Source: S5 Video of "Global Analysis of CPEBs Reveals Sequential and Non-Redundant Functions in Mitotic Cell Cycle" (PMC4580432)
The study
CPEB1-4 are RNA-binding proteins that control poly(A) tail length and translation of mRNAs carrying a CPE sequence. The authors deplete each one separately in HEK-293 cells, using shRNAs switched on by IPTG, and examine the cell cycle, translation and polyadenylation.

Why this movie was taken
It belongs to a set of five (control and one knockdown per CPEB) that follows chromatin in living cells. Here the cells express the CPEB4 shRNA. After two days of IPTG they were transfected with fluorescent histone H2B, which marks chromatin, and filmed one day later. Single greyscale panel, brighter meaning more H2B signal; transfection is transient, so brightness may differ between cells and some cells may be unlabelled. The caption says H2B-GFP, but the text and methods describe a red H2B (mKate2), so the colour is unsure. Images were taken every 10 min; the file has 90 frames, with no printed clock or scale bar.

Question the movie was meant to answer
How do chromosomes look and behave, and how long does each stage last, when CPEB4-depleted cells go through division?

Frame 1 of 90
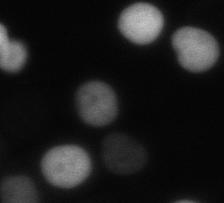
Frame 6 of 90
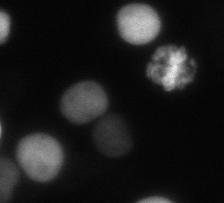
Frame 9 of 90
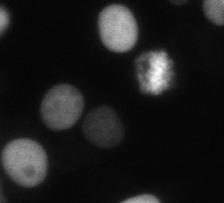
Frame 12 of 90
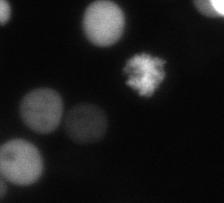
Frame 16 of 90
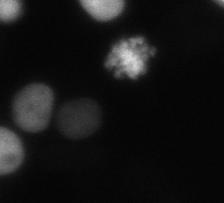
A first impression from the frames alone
Mitotic outcome is all-or-none and follows H2B brightness. Seen: in one field, the dim cell goes from condensation to sister separation in about 40 min (frames 19-23). Two bright cells stay condensed for about 860 min (frame 2 or 3 to 88) and at least 460 min (frame 44 to 90). No cell is mildly slow. Inference: knockdown may act as a threshold, or H2B load or light dose may set the fate. The background says transfection is transient, so brightness could also mark plasmid or transfection stress. If so, arrest length could be partly independent of CPEB4. Three cells cannot separate these causes.

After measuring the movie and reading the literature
Bright arrested cells: three-cell pattern, not a rule
In this film of CPEB4-depleted human cells the two cells stuck in division are brighter than the one that divides on time, but three cells cannot make that a rule, and the paper's own 50-cell chart shows delays of many lengths rather than all-or-none.

The tests that would decide this cannot be run on the files: nobody has paired mitotic duration with H2B brightness across many cells, no equally bright control cell is seen dividing, and CPEB4 was not measured per cell.

What is seen is sound but small. Three cells in the film can be timed. A dim cell condenses at frame 19 and has separated by 23, about 40 min. Cell A condenses at frame 2 and pulls apart, joined by a chromatin bridge, at 88-90, about 860 min. Cell B condenses at frame 44 and has not visibly divided at the end, so at least 460 min. In 3 of 3 cells brightness matches outcome: about 170k for A, 195k for B, 45-52k for the dim cell. The measure behaves, halving when the dim cell divides and staying steady in A. Similar nuclear areas argue against a large difference in DNA content.

The rule does not follow. By luck alone, the one fast cell would be the dimmest one time in three. Another bright cell leaves in interphase, and a bright pair that may be sisters hints that a bright cell had divided, though that was not filmed.

The other movies cannot test it, with about one scored mitosis each. Some lean towards brightness: the fast cells in S1 and S4 are dimmer than some neighbours, the slow cell in S3 is bright, and S4 has a bright textured edge nucleus that might be arrested. S2 leans the other way, with the condensed cell about half as bright as its interphase neighbour. S3's 280-290 min is also intermediate, against all-or-none.

The source chart settles 'all-or-none'. Fig 2B's 50 CPEB4 cells begin separating after about 20-40, 60-130 or 250-260 min, and a few not by 400 (by eye). Cell A is the example printed in Fig 2A, so the field was probably chosen for its arrest (inference). The shRNA line is stable and H2B is transient, so brightness should not report knockdown. Transiently labelled controls finish within about 140 min, which argues against label or light alone, though their brightness is unknown.

Strong blue light prolongs mitosis in H2B-labelled RPE1 cells (PMC10620154), so a contribution from label or light remains possible, at about one in four. I judge the observation to be variable penetrance already plotted in the source; all that is left as new is an untested brightness order in three cells. The supplementary figures could not be opened.

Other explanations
1. H2B load, transfection stress or light dose adds to the delay in bright cells (about 25% as a contributor, about 5% as main driver). For: 3 of 3 cells ordered by brightness, 3.5-4 fold; S1, S3, S4 lean the same way; possible bright long-condensed edge cell in S4, where the paper finds CPEB3 dispensable; strong 488 nm light prolongs mitosis in H2B-mNeonGreen RPE1 cells (PMC10620154). Against: control lanes are not arrested, although their brightness is unknown; possible bright sister pair (inferred); dimmer condensed cell in S2. The minimal-laser statement in Methods follows the spinning-disk description; H2B cells were filmed on another microscope (ScanR), so it may not cover them.
2. Knockdown threshold, two outcomes (about 5%). For: 40 min against over 460 min here. Against: intermediate lanes in Fig 2B.
3. shRNA and H2B dose vary together (under 3%). Against: shRNA is in a stable inducible line, H2B a separate transient plasmid.
4. Bright cells hold more DNA (about 5%). Against: similar nuclear areas.
5. Brightness is a measuring artefact (under 3%). Against: signal halves at division and A is steady.
Rivals can act together; figures are not exclusive.

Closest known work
Nearest: PMC4580432 (source, opened): the same cells and spread of durations (Fig 2B). Left over as new: only that brightness orders 3 of 3 cells, which is untested as a rule.
PMC10620154 (opened, passages): high 488 nm light prolongs mitosis and delays alignment in stable H2B-mNeonGreen RPE1 cells sorted for low expression. Same: light as a confounder of mitotic timing. Differs: varies light, not H2B level; no knockdown; denser imaging.
PMC5120223 (opened, passages): CPEB4 shRNA in melanoma gives consistent but infrequent mitotic defects, less than 10% over control. Same: partial penetrance. Differs: cell type; main block in G1.
Not opened, abstracts only: PMC12738901, PMC8718804 (light dose; the second says mitotic delay was not a sensitive measure), PMC3006339 (cell-to-cell variation in mitotic arrest), PMC5089860 (CPEB4 activated in M phase).
Searches found no direct test of H2B expression level against mitotic duration.

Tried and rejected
B's intensities in frames 34-40 (296-385k) are merged nuclei and were not used; dim-cell values after frame 28 are partly merged. Threshold tracks in S3 and S2 merged neighbours; S2 was re-measured with fixed discs, S3 brightness is by eye only. Comparing absolute brightness across movies was rejected, since background and scale differ; taken at face value, the fast cells in S1 (about 88k) and S4 (about 56-65k) would be dimmer than A, in favour of the rule. Bleaching, repeated frames and saturation do not explain the pattern. Edge cells (main 62-70, S4 36-56) were too truncated to score. S10 cannot score chromatin. Supplementary figures could not be opened. Not run, because the data are not in the files: duration against brightness in Fig 2B's 50 cells, CPEB4 staining, rescue, light-dose series.

